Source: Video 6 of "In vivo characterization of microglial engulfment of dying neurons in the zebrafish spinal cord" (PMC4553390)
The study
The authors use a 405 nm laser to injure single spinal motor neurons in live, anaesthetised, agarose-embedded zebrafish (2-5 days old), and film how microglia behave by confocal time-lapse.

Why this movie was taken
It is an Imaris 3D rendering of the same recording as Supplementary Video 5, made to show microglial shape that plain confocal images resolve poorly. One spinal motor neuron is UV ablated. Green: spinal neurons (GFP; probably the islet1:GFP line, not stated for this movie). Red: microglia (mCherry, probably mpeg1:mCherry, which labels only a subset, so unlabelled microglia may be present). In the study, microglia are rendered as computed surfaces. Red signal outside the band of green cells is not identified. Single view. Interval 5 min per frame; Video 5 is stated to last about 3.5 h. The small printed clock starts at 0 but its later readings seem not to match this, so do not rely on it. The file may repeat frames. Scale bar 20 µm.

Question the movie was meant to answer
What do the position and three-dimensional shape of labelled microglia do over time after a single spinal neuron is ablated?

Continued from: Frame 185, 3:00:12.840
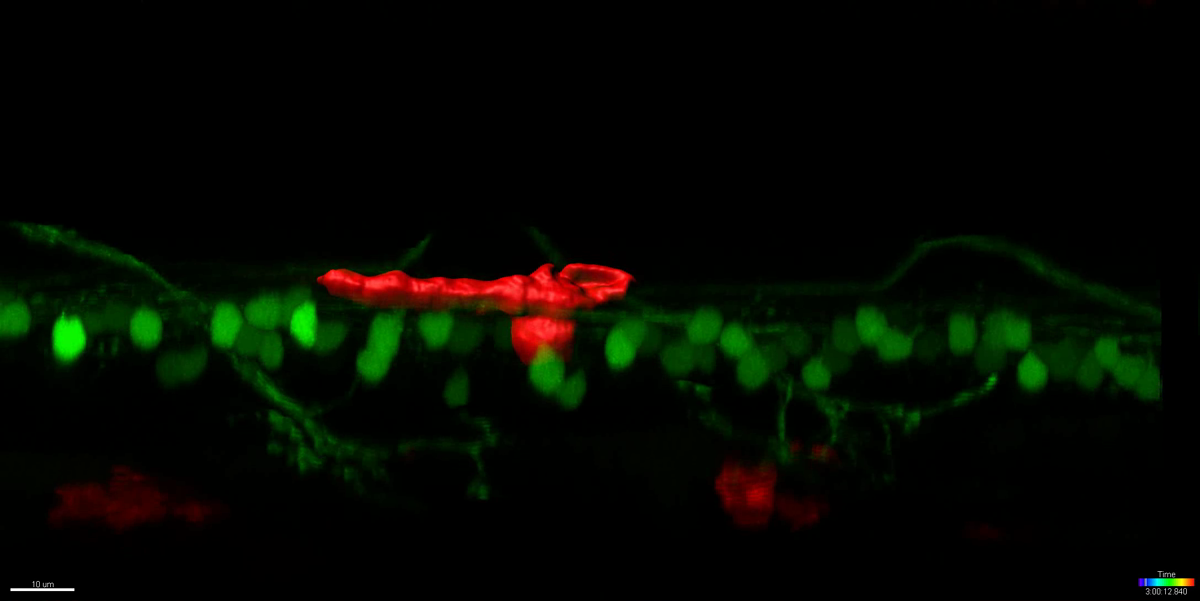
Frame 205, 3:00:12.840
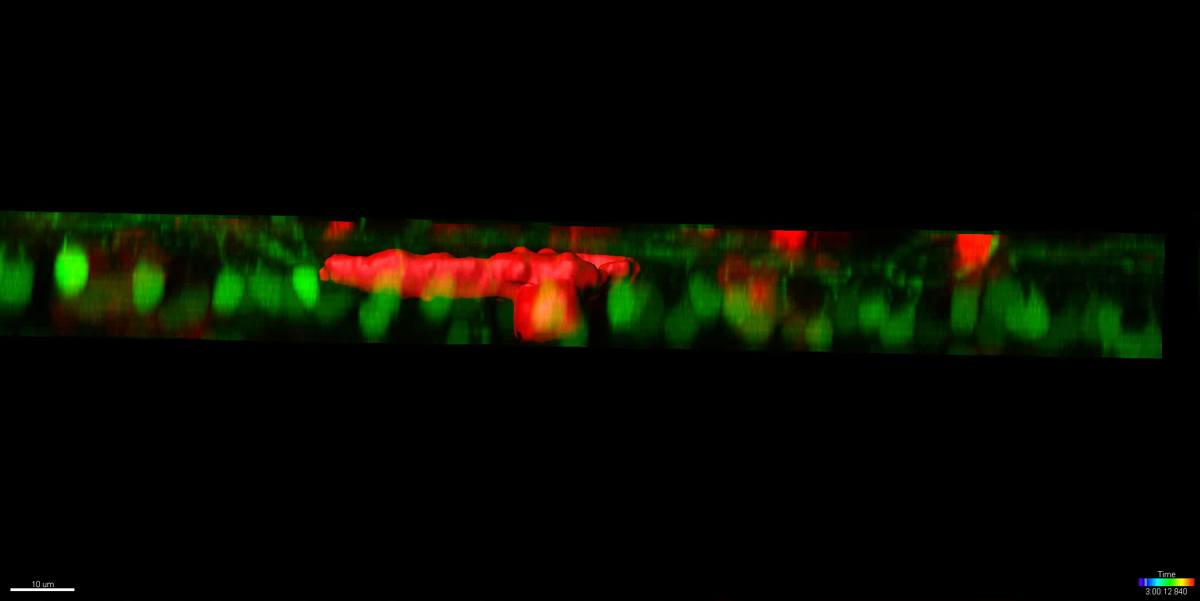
The microglia holds still again: the clock is stopped, and the cord is being turned to an edge-on view, so no engulfment or migration takes place.

This angle shows the cell's reach in depth. The stout lobe drops about 7 µm from the rod-shaped body and ends almost at the lower face of the roughly 20 µm slab, so it may be cut off there. The raised pocket rose about as far and also ended at a slab face, which supports lobe and pocket being one structure seen from opposite sides. The tip loop flattens to a thin bar level with the body, making it more a flat ring than a tube.

A GFP soma now glows across much of the lobe, resembling cargo. In the previous view it extended past the lobe's end, so it probably lies beside the lobe. Other somata overlie the body in the same way, so overlap alone shows neither uptake nor contact.

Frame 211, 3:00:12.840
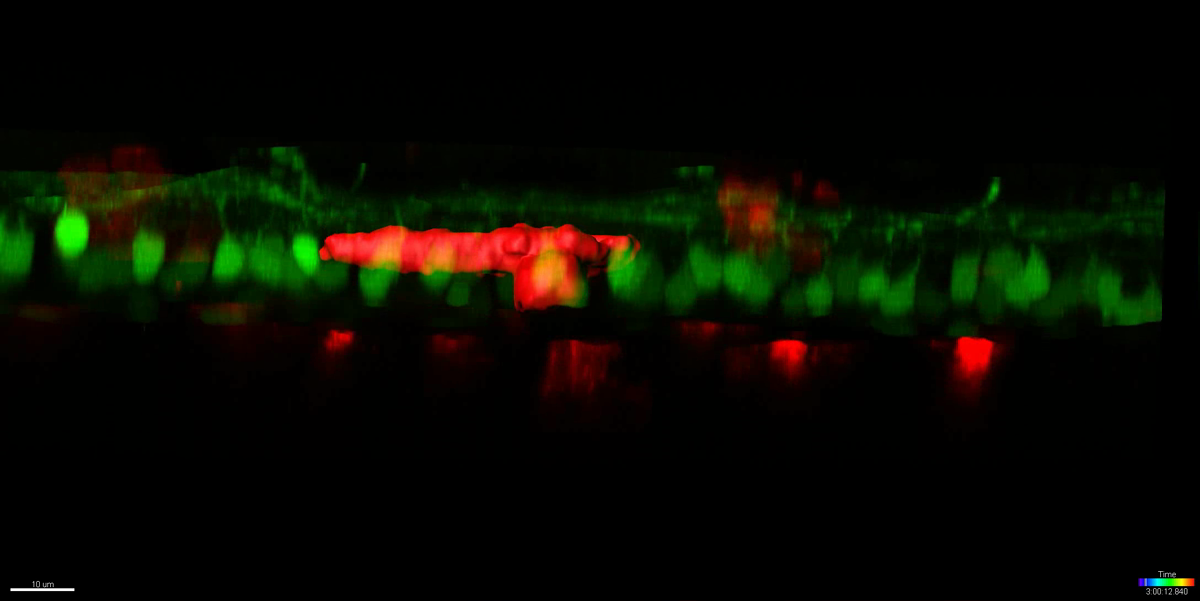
The microglia neither moves nor takes anything up: the clock is stopped, and the cord is only being turned away from edge-on.

The GFP soma at the lobe stays in line with it while distant mCherry patches sweep past. That does not show contact: the cord turns about its long axis, so a soma at the same level along the cord stays aligned, and one a few micrometres nearer or farther barely shifts over such a small turn. Part of the soma still extends past the lobe's edge, which argues against full enclosure. Other somata stay aligned with the rod-shaped body in the same way, so this is probably ordinary crowding around living neurons, and a soma that is still bright is unlikely to be the ablated one.

The longitudinal fibres now separate from the body, with thin, apparently unbroken neurites rising from the soma row. One group of mCherry patches, including a faintly streaked one, separates from the row on the side opposite the fibres. A dark gap divides these patches from the lobe, so they are not parts of this microglia.

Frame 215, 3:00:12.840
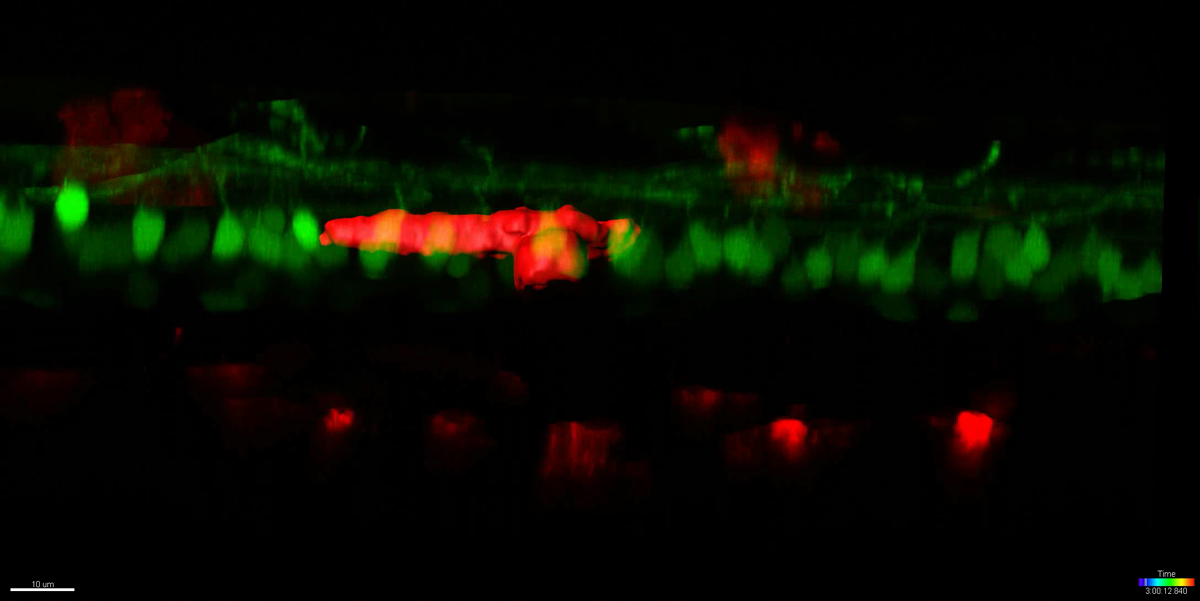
The microglia stays fixed: the clock is still stopped and the cord is only turning toward a more face-on view, so the cell neither migrates nor engulfs anything.

The overlap between neurons and microglia changes with the angle. GFP somata that partly showed below the rod-shaped body now glow across its full width, and the soma beside the looped tip slides over that tip, so these overlaps are at least partly projection. The glow of the soma at the stout lobe has moved toward the lobe's base, and less of it extends past the edge. Such a shift under a rigid turn means that soma and lobe lie at different depths, which argues against enclosure.

The longitudinal fibres resolve into several strands, joined to the somata by thin, apparently intact neurites. Dimmer somata emerge beneath the main row, probably deeper neurons. The outlying mCherry patches seem only 15-20 µm from the row because of the tilt; in the face-on view at the start, this group lay about 75 µm or more away, so these cells are well outside the cord.

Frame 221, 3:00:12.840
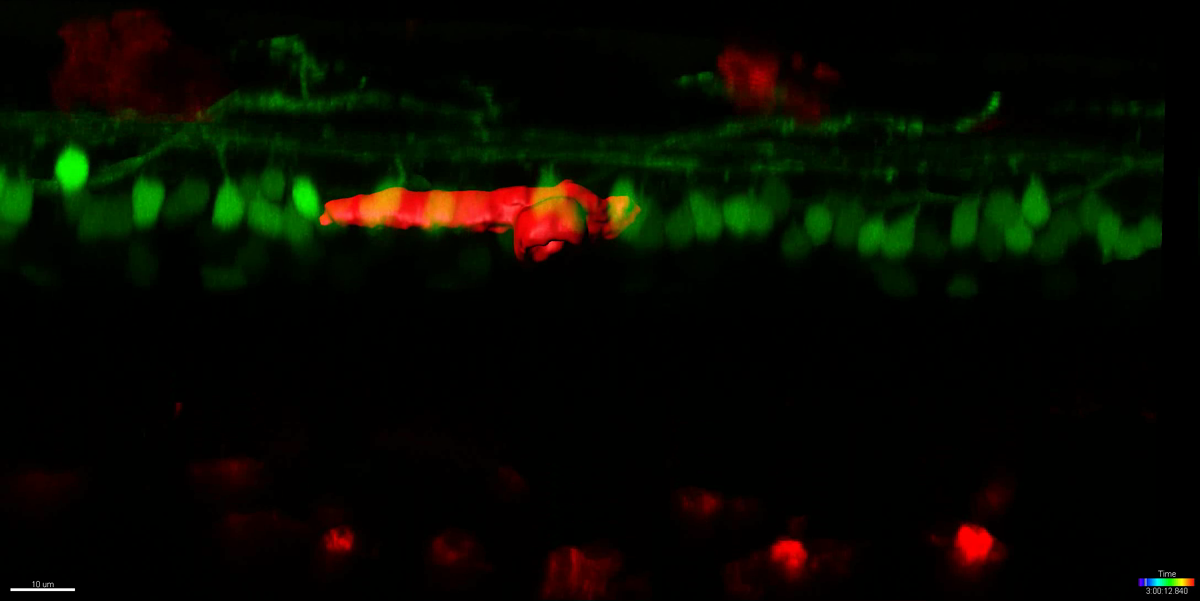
The microglia is unchanged: the clock is still stopped and the cord is only turning further toward face-on, so there is no migration, closure or uptake.

The turn exposes the far end of the stout lobe, which proves to be hollow. A notch there widens steadily into an opening with a smooth inner wall, so the lobe is very probably the pocket first seen as a ring. That restores the cup-like shape, although this end lies near the slab face, and a rendered process cut there would also look open.

No GFP shows inside the opening. The GFP glow over the lobe has drifted toward its base and upper side, while GFP now emerges beyond the rod-shaped body at the same level. If this is the same soma, it lies at another depth, as its earlier drift suggested, and is a neighbour rather than cargo. A target that has lost its GFP could still be inside, unseen.

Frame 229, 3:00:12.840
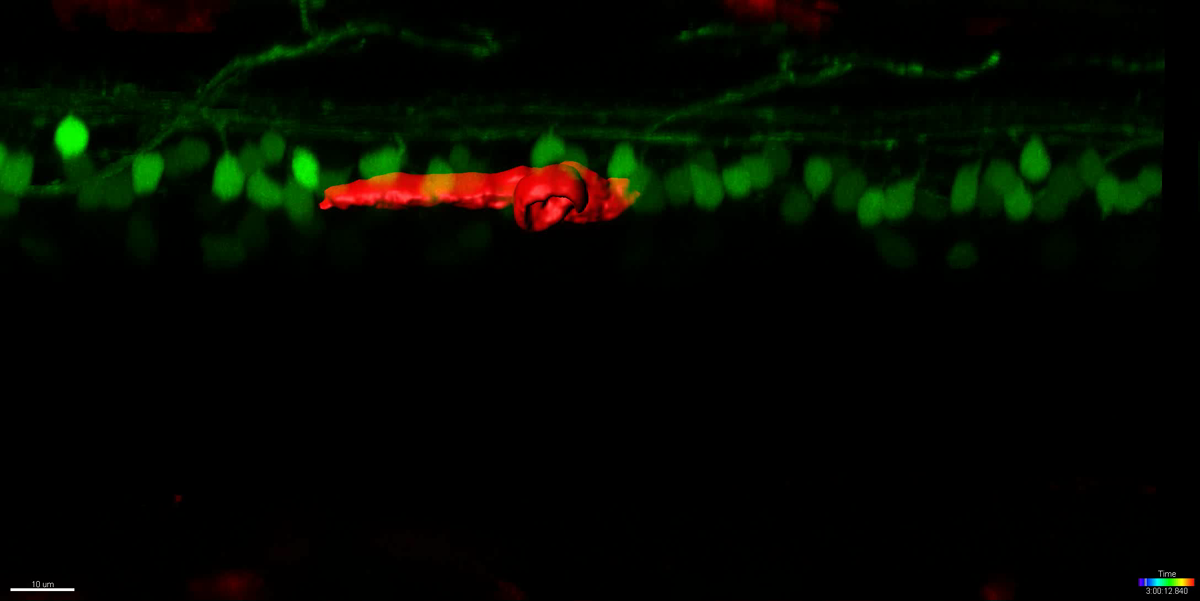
The microglia keeps its form: the clock is still stopped and the cord is only turning closer to face-on, so there is again no migration, closure or uptake.

The turn settles the question of the GFP soma at the lobe. Its glow slides off the lobe, and a smooth, intact soma with a thin neurite emerges beyond the rod-shaped body. It therefore lies at another depth and is neither inside the lobe nor wrapped by it. Other somata come clear of the body in the same way, although one still overlaps its middle and another its tip.

The lobe now faces us as a rounded hood about 11 µm across, matching the rim first seen as a ring and supporting their identity. Its curved inner wall holds no visible GFP, and a dark cleft separates it from the tip. A cup around non-fluorescent remains is possible, as is a process cut off at the slab face.

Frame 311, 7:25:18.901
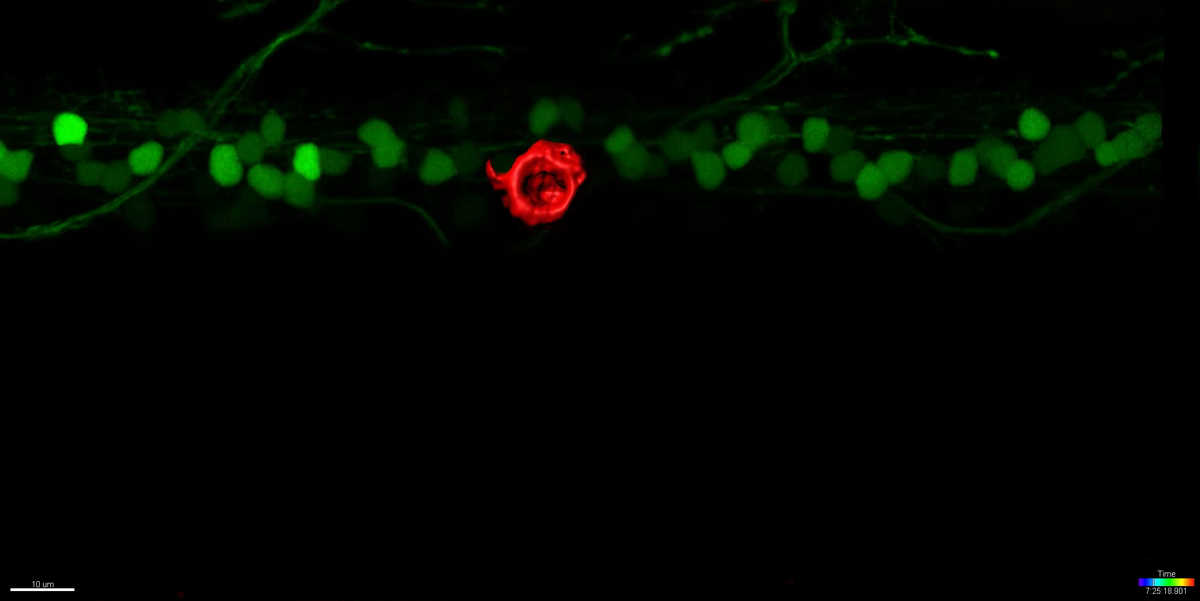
The microglia has pulled in both ends and gathered around its cup, changing from a migrating rod into a compact, amoeboid cell. After the turning ends and the clock restarts, the rod, about 50 µm long, collapses early to a body roughly 14 µm across, with only a short lobe left. This probably reflects actomyosin contraction drawing cytoplasm to the target. In other work, microglia often round up this way while engulfing and digesting debris.

The cell then stays at the site, remodelling its rim; late on, the lobe is lost and a thin, hooked process appears, perhaps renewed probing. Because the hollow persists while the rest of the cell reorganises, a chance slice through a process now seems less likely, favouring a phagocytic cup or large vacuole. Lumpy mCherry surfaces lie inside, but no visible GFP, so cargo remains unproven. Surrounding GFP somata and axons persist, so any removal is local.

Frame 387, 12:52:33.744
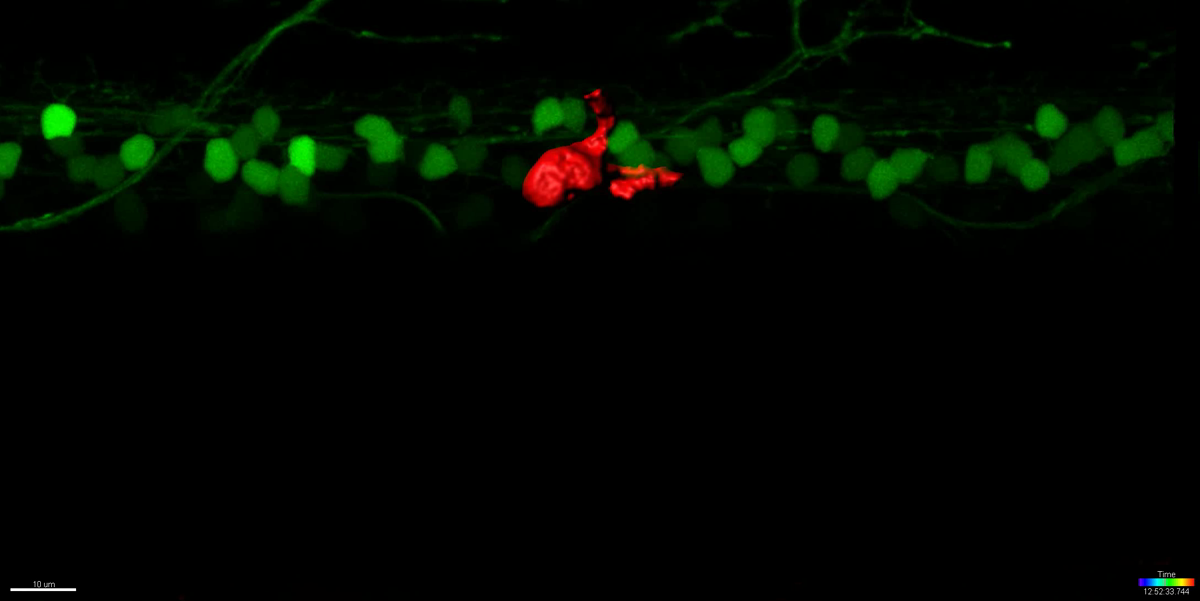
The microglia closes its hollow and then begins to branch again, passing from a compact, cup-like state back toward surveying over roughly 35 min, at 5 min per frame. First the inner surface fills the cup, while a smaller ring, about 4 µm wide, forms on its flank and soon opens. The large hollow then disappears, leaving a nearly solid body. This could be a phagosome sealing and shrinking as cargo is digested, an abandoned cup, or the cell shifting in depth against the slab face. In other work on zebrafish brain, close to 60% of microglial cups sealed around a corpse and the rest were aborted (PMC9674339).

Afterward the cell pushes a stout arm between somata, which gives way to one process reaching toward the longitudinal fibres and another spreading along the soma row. The hooked process comes and goes before disappearing, as probing would. The separate mCherry fragments are probably tips joined by membrane too thin to render: the unrendered recording shows them continuous with the body, making a second cell unlikely. Neighbouring somata remain intact, so overlap with them does not show uptake; no GFP cargo ever appeared inside.

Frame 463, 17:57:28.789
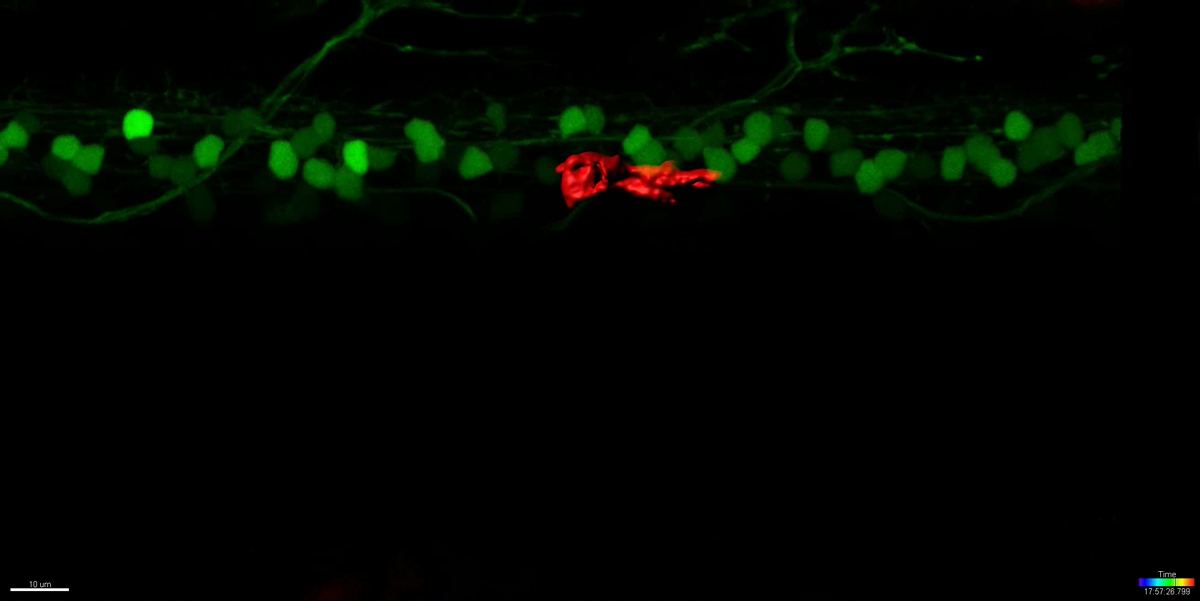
The microglia keeps its position beside the soma row but reopens its body and goes on probing with its branches. The nearly solid body, still about 11 µm across, develops a hole early, then several, and ends as a partly hollow shell whose opening faces the branch, while its far side stays solid. The closure I linked to digestion was therefore not lasting. The reopening may reflect a new or swelling vacuole, a cup reforming, or the cell shifting against the slab face. The opening holds no visible GFP.

The branches behave differently. The process toward the longitudinal fibres forks, shortens, regrows and finally pulls back, as exploratory, actin-driven probing would. The branch along the soma row reaches almost 30 µm, then shortens to about 18 µm and grows thicker and more lobed, perhaps receiving cytoplasm from the hollowing body. The narrow gap between branch and body is probably a thin neck lost in rendering, since the unrendered recording shows the two joined.

Surrounding somata and axons persist, with no visible spreading degeneration. The faint distant mCherry enters with the widening view, so it does not show recruitment.

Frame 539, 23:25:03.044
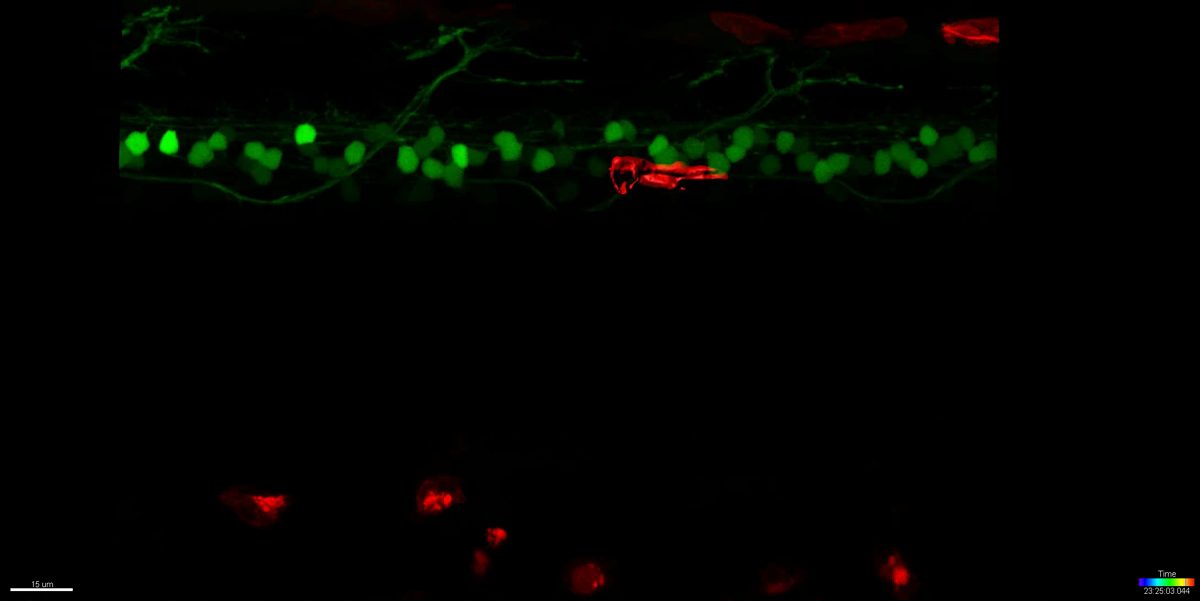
The microglia stays beside the soma row but shifts its shape from body toward branch. Its hollow body shrinks from about 11 to 7 µm along the cord, and the wall ends as a thin, broken loop with a short foot. The lobed branch loses its side twigs and becomes straight, parallel strands. The cell's total reach grows from about 28 to nearly 35 µm, then falls back to about 29 µm. This suggests continued local probing, perhaps guided by neighbouring somata or fibres, rather than departure or renewed migration.

The gap between body and branch narrows until they appear to touch, which again favours one cell. The changing hole shows no GFP cargo, so a vacuole, a cup or incompletely rendered membrane all still fit.

Nearby somata and axons look intact. The mCherry cells outside the cord, probably macrophages, form two populations: rounded ones about 75 µm or more away on the microglia's side, which change internally, and long, flat ones just beyond the arbors, only about 20 µm from the soma row, which come into view and change outline. Neither group enters the row here.

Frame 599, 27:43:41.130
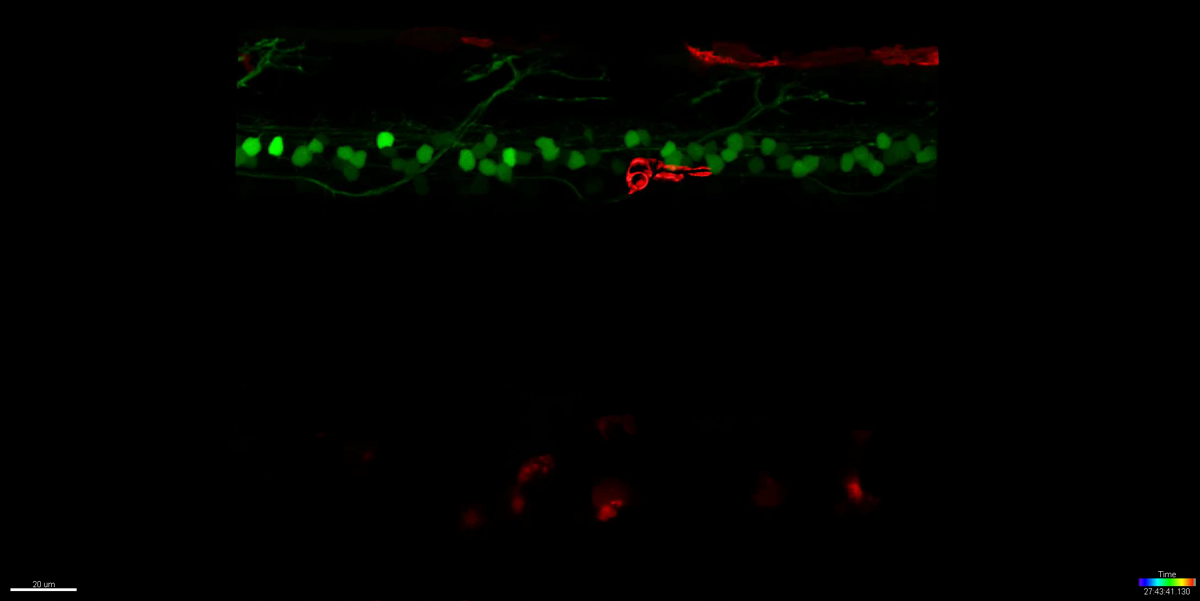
The microglia stays anchored beside the soma row and rebuilds mainly its body. The collapsing loop reopens and tilts, sends a short foot away from the row, then rounds into a thin-walled ring about 10 µm across with a cross-strand dividing two openings. The branch along the row changes less: it shortens only from about 21 to 18 µm and thins to two parallel strands. My earlier body-to-branch shift was therefore one swing of local remodelling, not a trend. Membrane drawn from branch to body is possible, but this microglia's mCherry also grows weaker, so some thinning may come from the surface threshold. The openings show no GFP cargo, so vacuoles, a re-forming cup and incompletely rendered membrane remain possible.

Neighbouring somata and motor arbors persist. Distant mCherry cells, probably macrophages, are more mobile: a rounded one dims, new signal appears beside the arbor farthest from the microglia, and the end of a long cell beyond the arbors extends along the cord, toward the microglia's level. It stays about 20 µm outside the soma row, so no outside cell reaches the site, and peripheral recruitment remains unsupported.

